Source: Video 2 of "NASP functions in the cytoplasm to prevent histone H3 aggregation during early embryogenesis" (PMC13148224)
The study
NASP binds histone H3. The authors use live imaging of early Drosophila embryos, which are syncytial and pass through rapid, synchronous nuclear cycles (NC) on maternally supplied protein, to ask where NASP acts and how it relates to the behaviour of H3.

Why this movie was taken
To follow NASP itself. Dendra2 was added by CRISPR to the C-terminus of NASP at its endogenous locus; the embryo otherwise serves as wild type. Single greyscale panel: brightness reports NASP-Dendra2 (unconverted green form, 488 nm excitation); there is no separate DNA or membrane marker. The caption gives the period as NC10-14. Airyscan confocal, 40x water objective, 25°C, stacks of 16 planes 1 µm apart; whether frames are projections is not stated. The methods give 45 s between stacks, but the interval in this file is uncertain and some frames are repeated. Printed clock, apparently min:s, runs from 00:00 to 50:30. Scale bar 20 µm.

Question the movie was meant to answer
Where is NASP in the early embryo, and does its distribution or level change during and between successive nuclear cycles?

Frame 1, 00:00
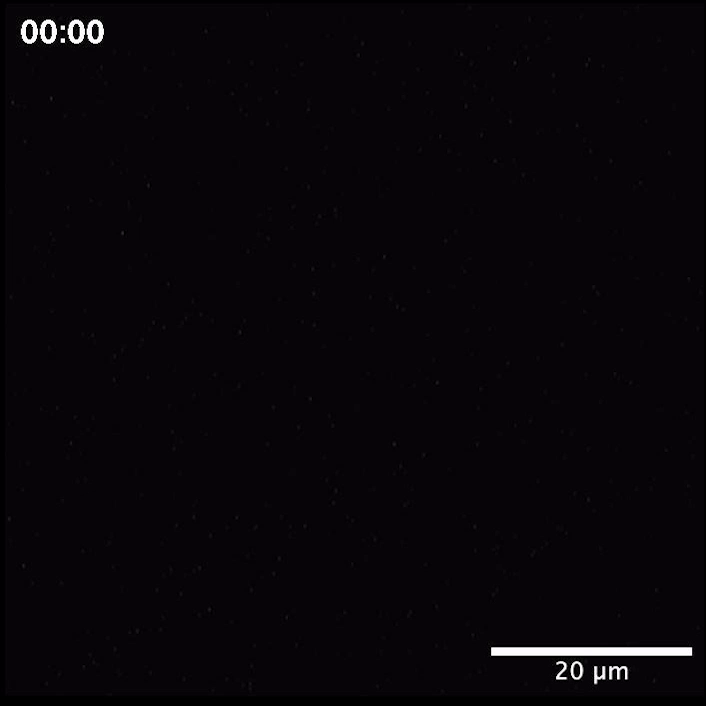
The early Drosophila embryo is a syncytium: its nuclei share one cytoplasm and divide nearly in step, running on proteins the mother loaded into the egg. In NC10-13 each cycle is known to take only about 8 to 20 minutes and alternates S phase with mitosis without gap phases, so every round needs a large supply of histones to package the new DNA. NASP binds H3 and, in other work, keeps the maternal H3-H4 pool from being degraded (PMC10058107). Because nuclei import proteins in interphase and open their envelope, at least partly, in mitosis, a soluble chaperone could move between nucleus and cytoplasm each cycle. NASP-Dendra2, made from the endogenous locus, will show whether it does, and whether its level changes as nuclei multiply in a fixed volume.

At this moment NASP is not concentrated in any nucleus: the cortex gives almost no signal, only sparse specks close to noise. Either the nuclei still lie below the imaged planes, as expected before about NC9, or they are in mitosis with NASP diluted through the cytoplasm; without a DNA marker the frame cannot choose. The near-total blackness is probably an acquisition or processing effect of the first stack rather than biology, because the study's H3.2-Dendra2 movie also opens on a black frame. Darkness here therefore does not mean NASP is absent.

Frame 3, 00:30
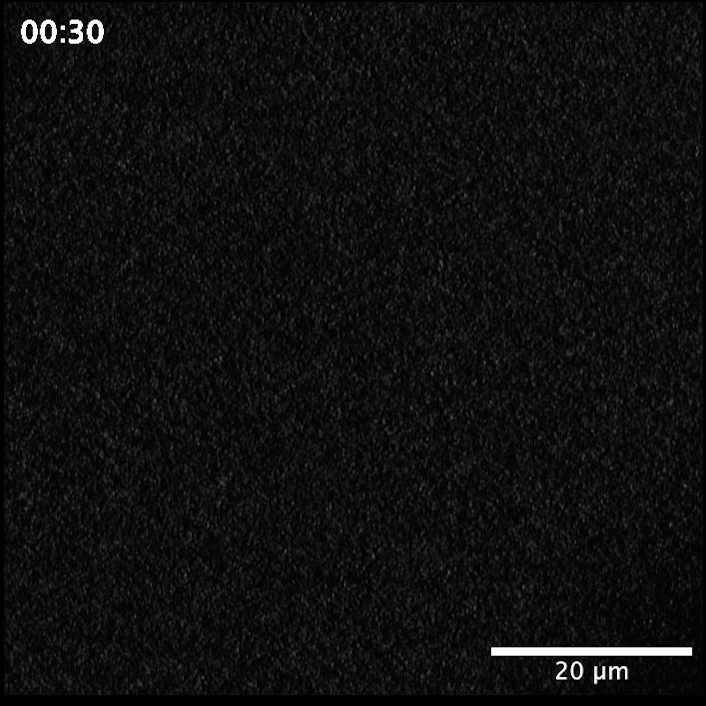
NASP still shows no sign of gathering in nuclei. What has appeared is a faint, fine-grained signal spread almost evenly over the cortex, with no discs, chromosome shapes or nucleus-sized gaps in it. If part of this is NASP-Dendra2, the chaperone is mixed through the shared cytoplasm. Nuclei still below the imaged planes would explain this at least as well as nuclei in mitosis whose open envelopes cannot hold a soluble protein.

The rise itself is almost certainly not a biological increase. Translation plus the slow maturation of Dendra2 could hardly lift the whole field in 30 s, and release from nuclei would be expected to start from bright nuclei, which were not there at 00:00. The step falls between the first stack and the next, and the study's H3.2-Dendra2 movie makes the same step, so the first stack was probably recorded or processed differently. Much of the grain may be noise. Nuclei that re-form and fill together would favour mitosis; nuclei that enter one by one would favour depth.

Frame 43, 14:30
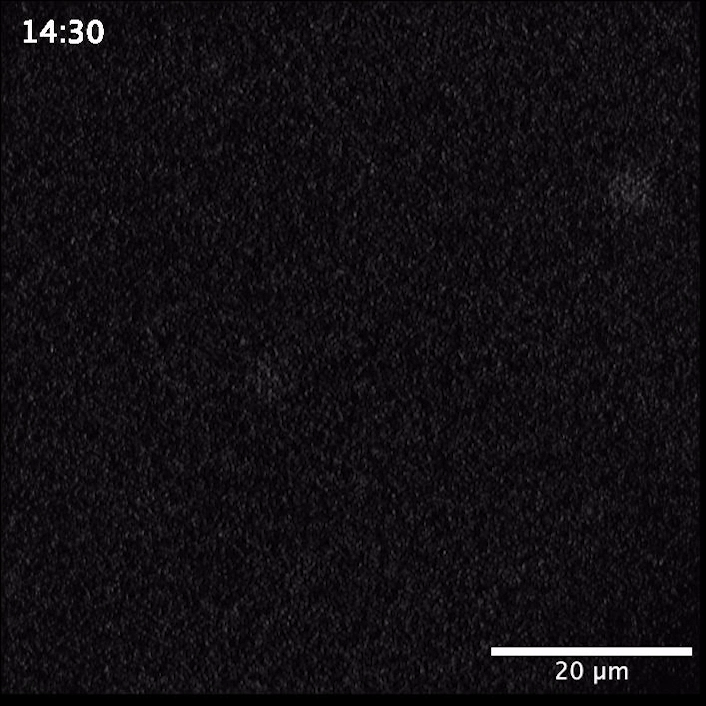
NASP is now concentrated in what are probably the first nuclei reaching the imaged layer: two faint, blurred patches, each about 4-5 µm across and some 40 µm apart, stand out from a cortex that stayed featureless for most of the interval. Nuclei are known to travel outward from the embryo interior, carried by their microtubule arrays, and arrive at the surface around NC9-10. The soft edges and sparse spacing fit nuclear tops just entering the imaged planes, with NASP already inside, rather than import beginning at this moment.

About 14 min without visible nuclei is too long for a mitosis of this stage, which lasts only minutes, and is better explained by nuclei lying too deep. Near-synchronous nuclei refilling after mitosis should also brighten together across the field, whereas only two show here. The unchanged grain between them may be largely noise, so it says little about cytoplasmic NASP. With no DNA marker, the nuclear identity remains provisional until the patches sharpen and neighbours appear.

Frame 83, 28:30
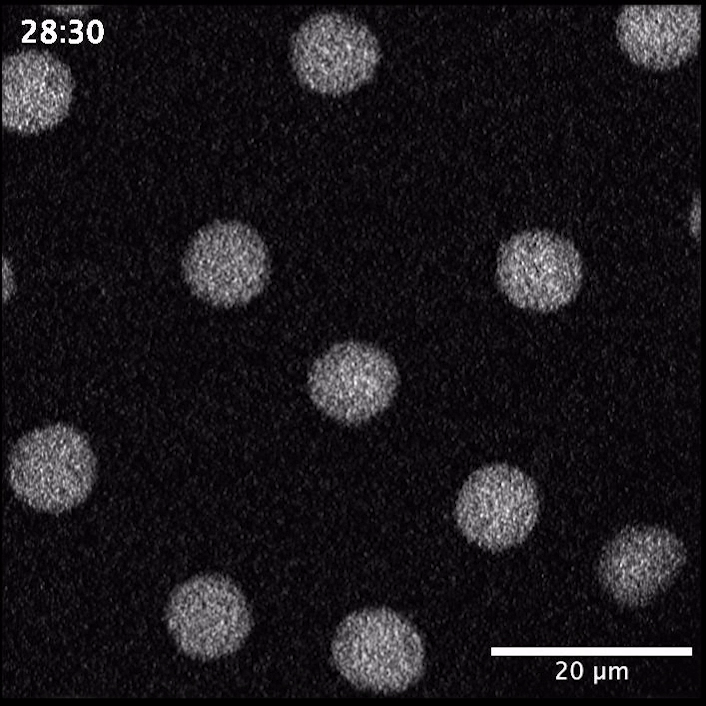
NASP has gone through one full cycle of nuclear accumulation, release and re-import. By 17:00 it filled about six round nuclei, roughly 8 µm wide, confirming the provisional nuclear identity of the earlier patches. By 19:00 only blurred traces remained near some former positions, and by 20:00 none did. From 23:00, faint and partly oval daughters regained NASP, and by 24:00 about eleven small, dim nuclei were present. The nuclei had therefore divided, probably NC9 into NC10: eleven nuclei in a field about 70 µm wide would give roughly 500 over the whole surface.

Envelope permeabilization in mitosis probably let soluble NASP escape into the far larger cytoplasm, where dilution alone could hide it. No chromosome-shaped signal is visible at 21:30, so NASP shows no strong binding to mitotic chromosomes. Its rapid return favours redistribution over destruction and resynthesis.

From 24:00 to now, the daughters swelled from about 6 to nearly 9 µm while their NASP signal roughly doubled. NASP content therefore rose much faster than nuclear volume, indicating sustained import that would place the chaperone beside H3 as DNA replicates. Whether the embryo's total NASP changed cannot be read from this.

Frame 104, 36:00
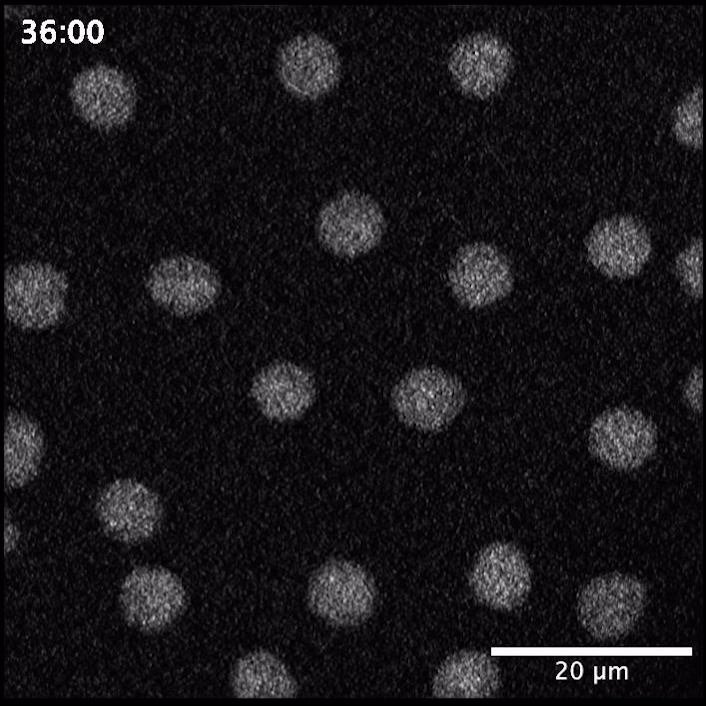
NASP has completed another release and re-import, and the nuclei have nearly doubled, probably passing from NC10 into NC11. All the nuclei, brightly filled at 28:30, have lost their NASP by 30:00; at 29:00 those toward one side of the field are already dimmer than the rest. Loss this fast and field-wide fits the nuclear envelopes becoming permeable at mitotic entry, with soluble NASP diffusing into the cytoplasm. The cytoplasmic grain is stronger at 30:00, as release predicts, though image processing could contribute.

From 30:00 to 33:30 no chromosome-shaped signal appears, strengthening the case that NASP does not detectably concentrate on mitotic chromosomes. NASP begins to return at 34:00, and by 35:00 about twenty small, dim daughters, some oval, have regained it together, as expected once envelopes re-form and import resumes. By 36:00 they are rounder, brighter and wider, up from about 6 to 6.6 µm, so NASP is again accumulating as they swell.

They are still dimmer than the 28:30 nuclei, but they are earlier in interphase, so this does not yet show that NASP per nucleus falls with each cycle.

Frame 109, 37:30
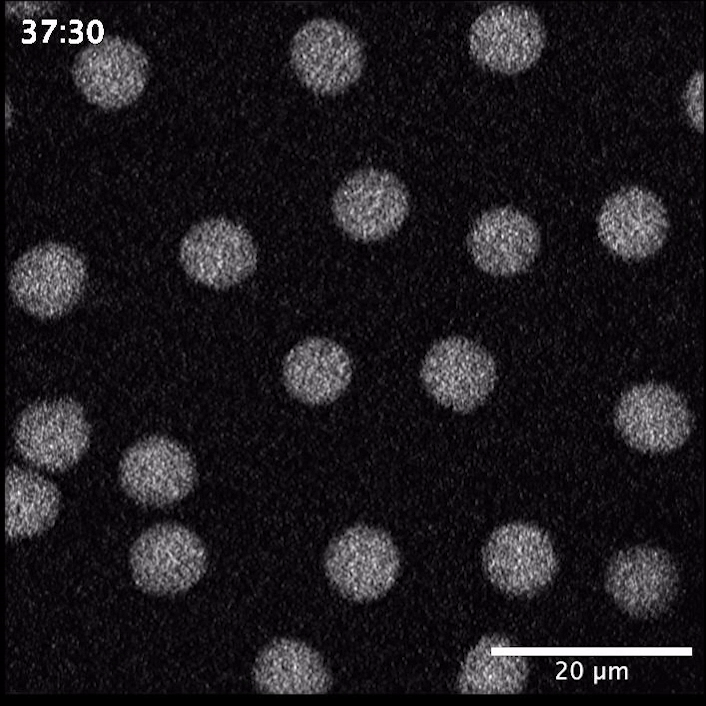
The NC11 nuclei (numbering still provisional) are well into interphase and still importing NASP. Over 90 s they grow together from about 6.6 to 7.5 µm, and the oval ones round up. For spheres, that is roughly a 1.5-fold rise in volume. NASP signal brightens modestly instead of thinning out, so its content per nucleus must rise faster than volume. A focus shift alone would be unlikely to enlarge so many nuclei in step.

NASP fills each nucleus evenly, with no resolvable foci, rim or exclusion zone, as expected of a largely soluble nucleoplasmic pool. Nuclear cycles of this stage are known to begin replicating almost as soon as mitosis ends, so NASP is probably accumulating while new DNA draws on H3; neither is visible here. One nucleus remains dimmer than its neighbours, perhaps because it sits deeper.

The nuclei also drift broadly together by about 3 µm, through cortical flow or embryo movement. None divides or releases NASP, and because they are still filling, a comparison with peak NC10 levels would be premature.

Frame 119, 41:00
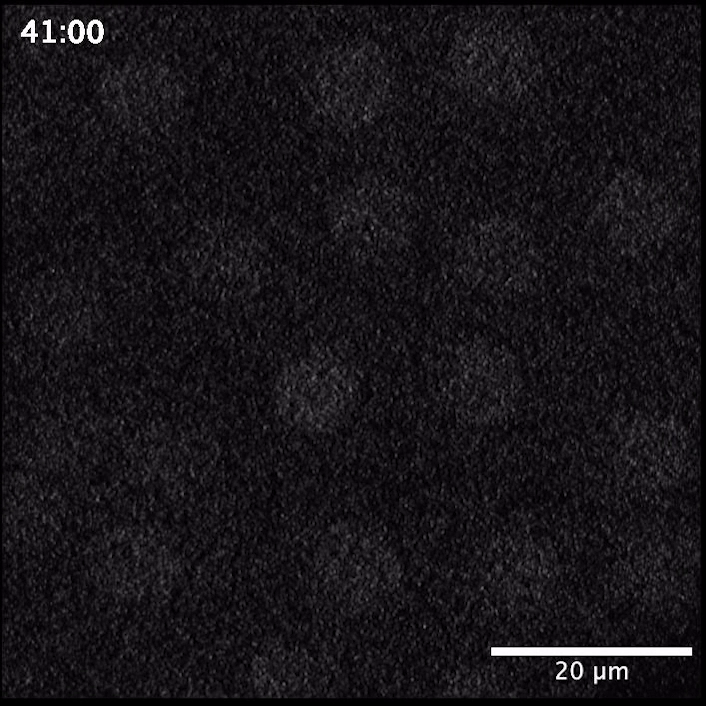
The NC11 nuclei have finished filling and are now releasing NASP as they enter mitosis. They brighten until about 39:30, then level off, and widen to about 8.5 µm by 40:00, slightly less than the nearly 9 µm of NC10. By 40:30 NASP dims in place, and by 41:00 only faint, blurred nucleus-sized patches remain, so the nuclei lose in about a minute what took about six to import.

At 40:30 NASP dims evenly inside still fairly distinct outlines, which suggests leakage through a newly permeable envelope rather than envelope collapse. Mitosis in these embryos is known to be semi-open (PMC6027884), with envelope membrane partly persisting. The stronger grain between nuclei fits NASP dispersing into the cytoplasm, though processing may contribute.

Release is not perfectly simultaneous: a cluster of neighbours at one side dims first and has nearly vanished while central nuclei still retain a trace. This is probably a mitotic wave crossing the shared cytoplasm; in other work such waves are attributed to Cdk1 activity, and a mechanical contribution has also been proposed (PMC3813724). The residue shows no chromosome shapes.

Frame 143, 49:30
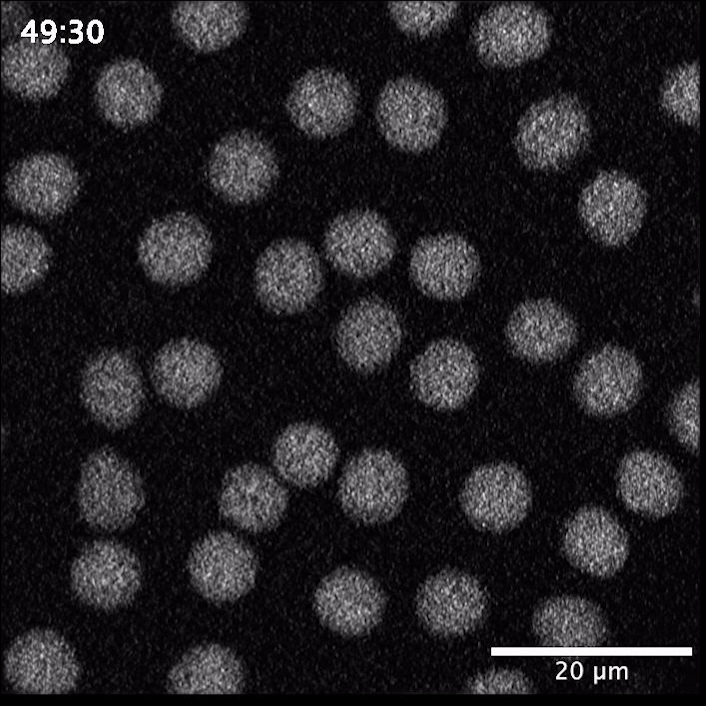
NASP has gone through a third release and re-import, and the nuclei have roughly doubled again to about 35, probably passing from NC11 into NC12. The last traces are gone by about 41:30, and NASP stays dispersed through 45:30 with no chromosome-shaped signal. This is the third mitosis in which it does not detectably concentrate on chromosomes.

NASP begins to return at 46:00, and by 46:30 small, dim daughters about 5 µm wide, several oval, take it up across the whole field, as expected once envelopes and pores re-form. Over the next 3 min they round up, brighten strongly and reach about 7 µm. Volume rises roughly 2.5-fold while NASP becomes more concentrated, so import clearly outpaces swelling.

The grain between nuclei darkens steadily as they fill, suggesting that they draw down the cytoplasmic pool, although image processing could contribute. These nuclei are slightly smaller and dimmer than NC11 nuclei at a similar age, probably because more nuclei now share the same cytoplasm. They may still be filling, so peak NASP levels cannot yet be compared.

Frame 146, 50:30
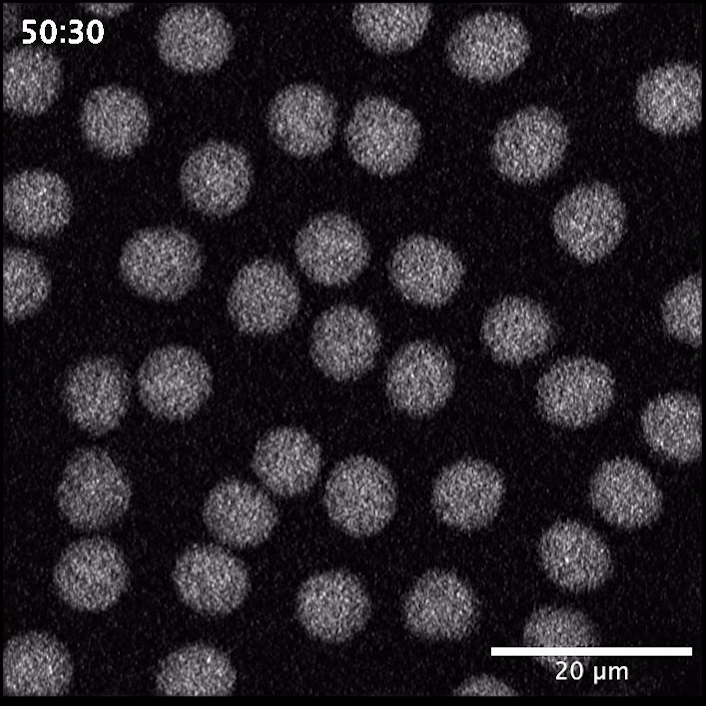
The nuclei, numbered provisionally as NC12, are still in interphase and still taking up NASP. Over this last minute they widen together from about 7.1 to 7.4 µm, roughly a 1.2-fold rise in volume if spherical. NASP brightness holds about steady or rises slightly, so import is now little more than keeping pace with swelling, whereas earlier it clearly outran it. NASP remains evenly nucleoplasmic, without resolvable foci. The nuclei also shift 1-3 µm by unequal amounts, which suggests cortical flow as well as any whole-embryo movement.

No nucleus releases NASP or divides, so the peak for this cycle is not yet reached and cannot be compared with earlier peaks.

So far NASP has filled nuclei four times and dispersed at three mitoses, and redistribution of a persistent pool explains this more simply than repeated destruction and resynthesis. Nuclear density, about 35 nuclei in a field roughly 70 µm wide, is the only stage marker available.

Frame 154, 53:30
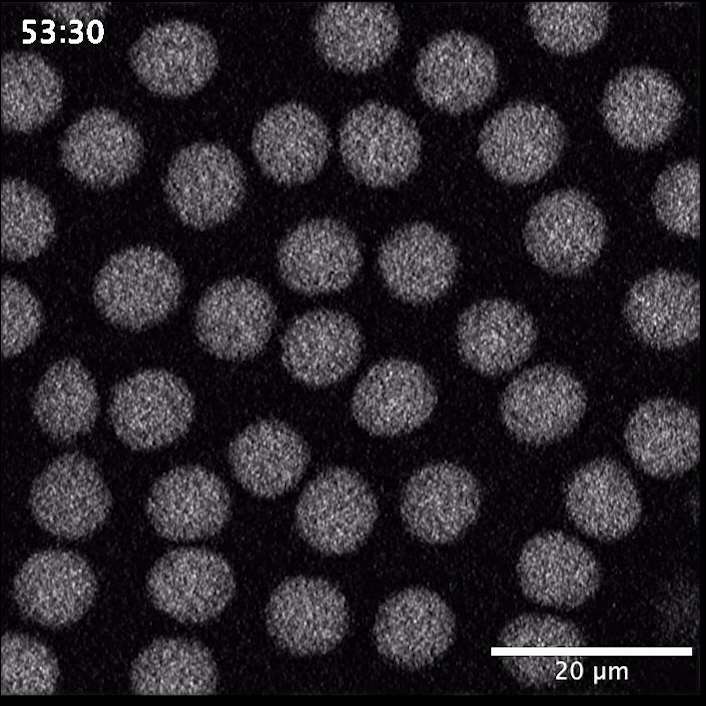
The nuclei, provisionally NC12, remain in interphase and keep importing NASP while they swell. Together they widen from about 7.4 to 8.2 µm, roughly a 1.3-fold volume rise if spherical. NASP brightness stays about level, so its content per nucleus is still rising roughly with volume. The signal remains evenly nucleoplasmic, and no nucleus releases NASP or divides.

NASP has now stayed nuclear for about 7.5 min, longer than the roughly 6.5 min seen in the previous cycle, and swelling is slower: NC11 nuclei reached about 8.5 µm in about 6 min. Longer interphase fits the known lengthening of S phase toward NC13, through later-replicating DNA and Chk1 restraint of Cdk1. Slower swelling probably reflects more nuclei sharing importable proteins.

One closely spaced pair moves apart, from about 7 to 9 µm between centres, probably as cytoskeletal forces even out spacing, amid a general cortical drift.

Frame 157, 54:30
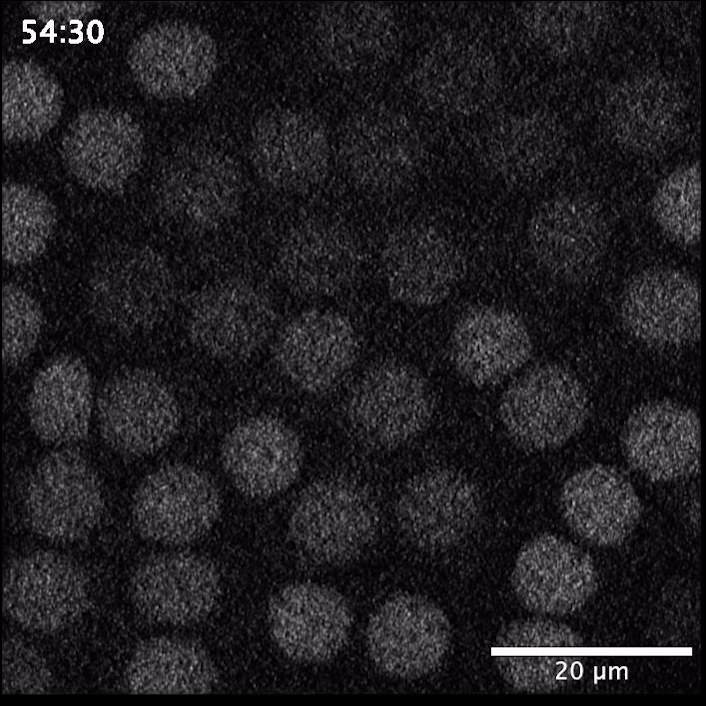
The nuclei are entering mitosis and releasing NASP for the fourth time. At 54:00 most still hold it, but a few have begun to dim. By 54:30 NASP is nearly gone from a broad central group extending to one side, while nuclei toward the other sides have dimmed less.

This resembles a mitotic wave, probably driven by Cdk1, but it is patchy: well-filled nuclei sit beside almost empty ones. Each envelope therefore probably becomes permeable at its own moment within a shared cytoplasmic signal. Dimming nuclei stay nucleus-sized, with blurred edges and no chromosome shapes, and the grain between them strengthens, as expected of soluble NASP leaking out.

NASP stayed nuclear for about 8-8.5 min. The nuclei peaked near 8.2 µm, slightly smaller than the 8.5 µm of NC11, and NASP inside them peaked at only about four-fifths of the NC11 brightness. Content per nucleus, if spherical, therefore fell by about a third. That is less than the halving a fully shared, fixed nuclear pool would predict, and the longer interphase may have let nuclei draw more from the cytoplasm. The density of about 35 nuclei in a field roughly 70 µm wide and some 14 min between releases fit NC12.

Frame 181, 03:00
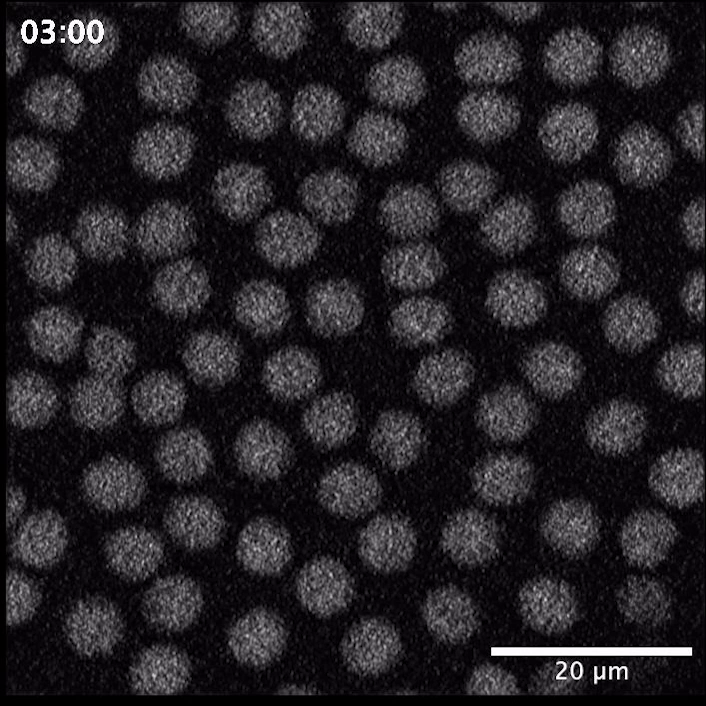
NASP has completed its fourth release and re-import, and the nuclei have doubled again, from about 35 to nearly 70. The clock has passed one hour, so 03:00 means 63:00. At 55:00 one oval nucleus near the edge of the field still holds NASP while all its neighbours have emptied, then loses it within the next 30 s; envelopes can evidently open tens of seconds apart in shared cytoplasm. NASP has left every nucleus by 56:00 and stays dispersed through 59:30, again without chromosome-shaped signal, making this the fourth mitosis in which it does not detectably concentrate on chromosomes.

At 60:00 faint daughters about 4 µm wide begin to regain NASP across the field, probably as envelopes and pores re-form. They reach just over 5 µm by 61:30 and 6 µm now, roughly a 1.5-fold volume rise in 90 s, while brightening. Import therefore outpaces swelling, and the darkening cytoplasm suggests a shared pool being drawn down. The quick refill, in twice as many nuclei, favours reuse of persistent NASP over resynthesis.

This density fits NC13. One dimmer nucleus probably lies deeper. The nuclei are still filling, so their smaller size is not yet a peak comparison.

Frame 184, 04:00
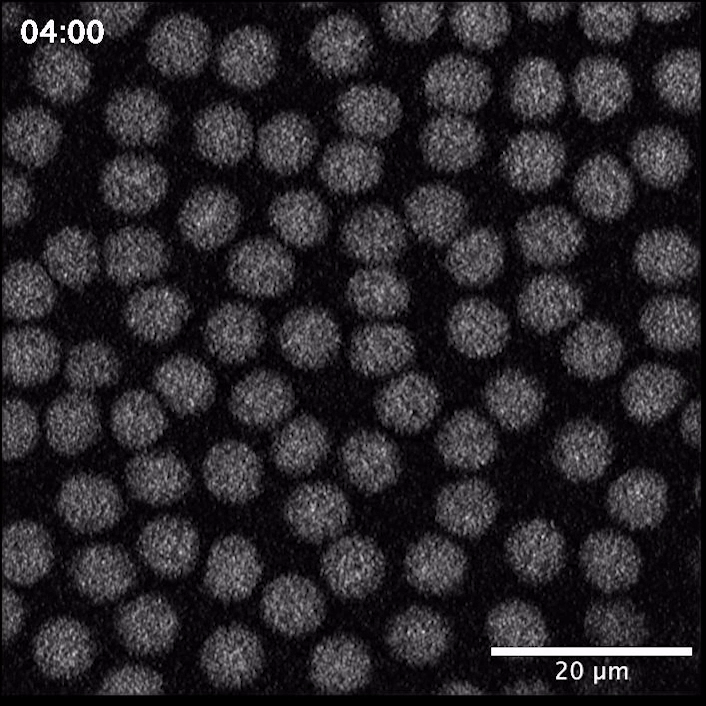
The nuclei, probably NC13, are still in interphase and still taking up NASP, though swelling has slowed. Over this minute (63:00 to 64:00) they widen together from about 6 to 6.3-6.4 µm, roughly a 1.2-fold volume rise if spherical. NASP brightness holds about level or rises slightly, so its content per nucleus is still increasing, now mainly in step with volume. NASP stays evenly nucleoplasmic, with no release or division.

About 4 min after NASP first reappeared, these nuclei remain smaller than last cycle's, which were near 7.5 µm at that age. Twice as many nuclei sharing one pool of importable proteins probably explains this, but it does not establish lower total NASP.

The nuclei also drift 3-5 µm together and draw slightly closer across the field, probably through cortical flow. In other work, such flows partly reverse the nuclear displacement of each mitosis; embryo rolling could contribute. One almost overlapping pair separates a little, probably as cytoskeletal forces adjust spacing.

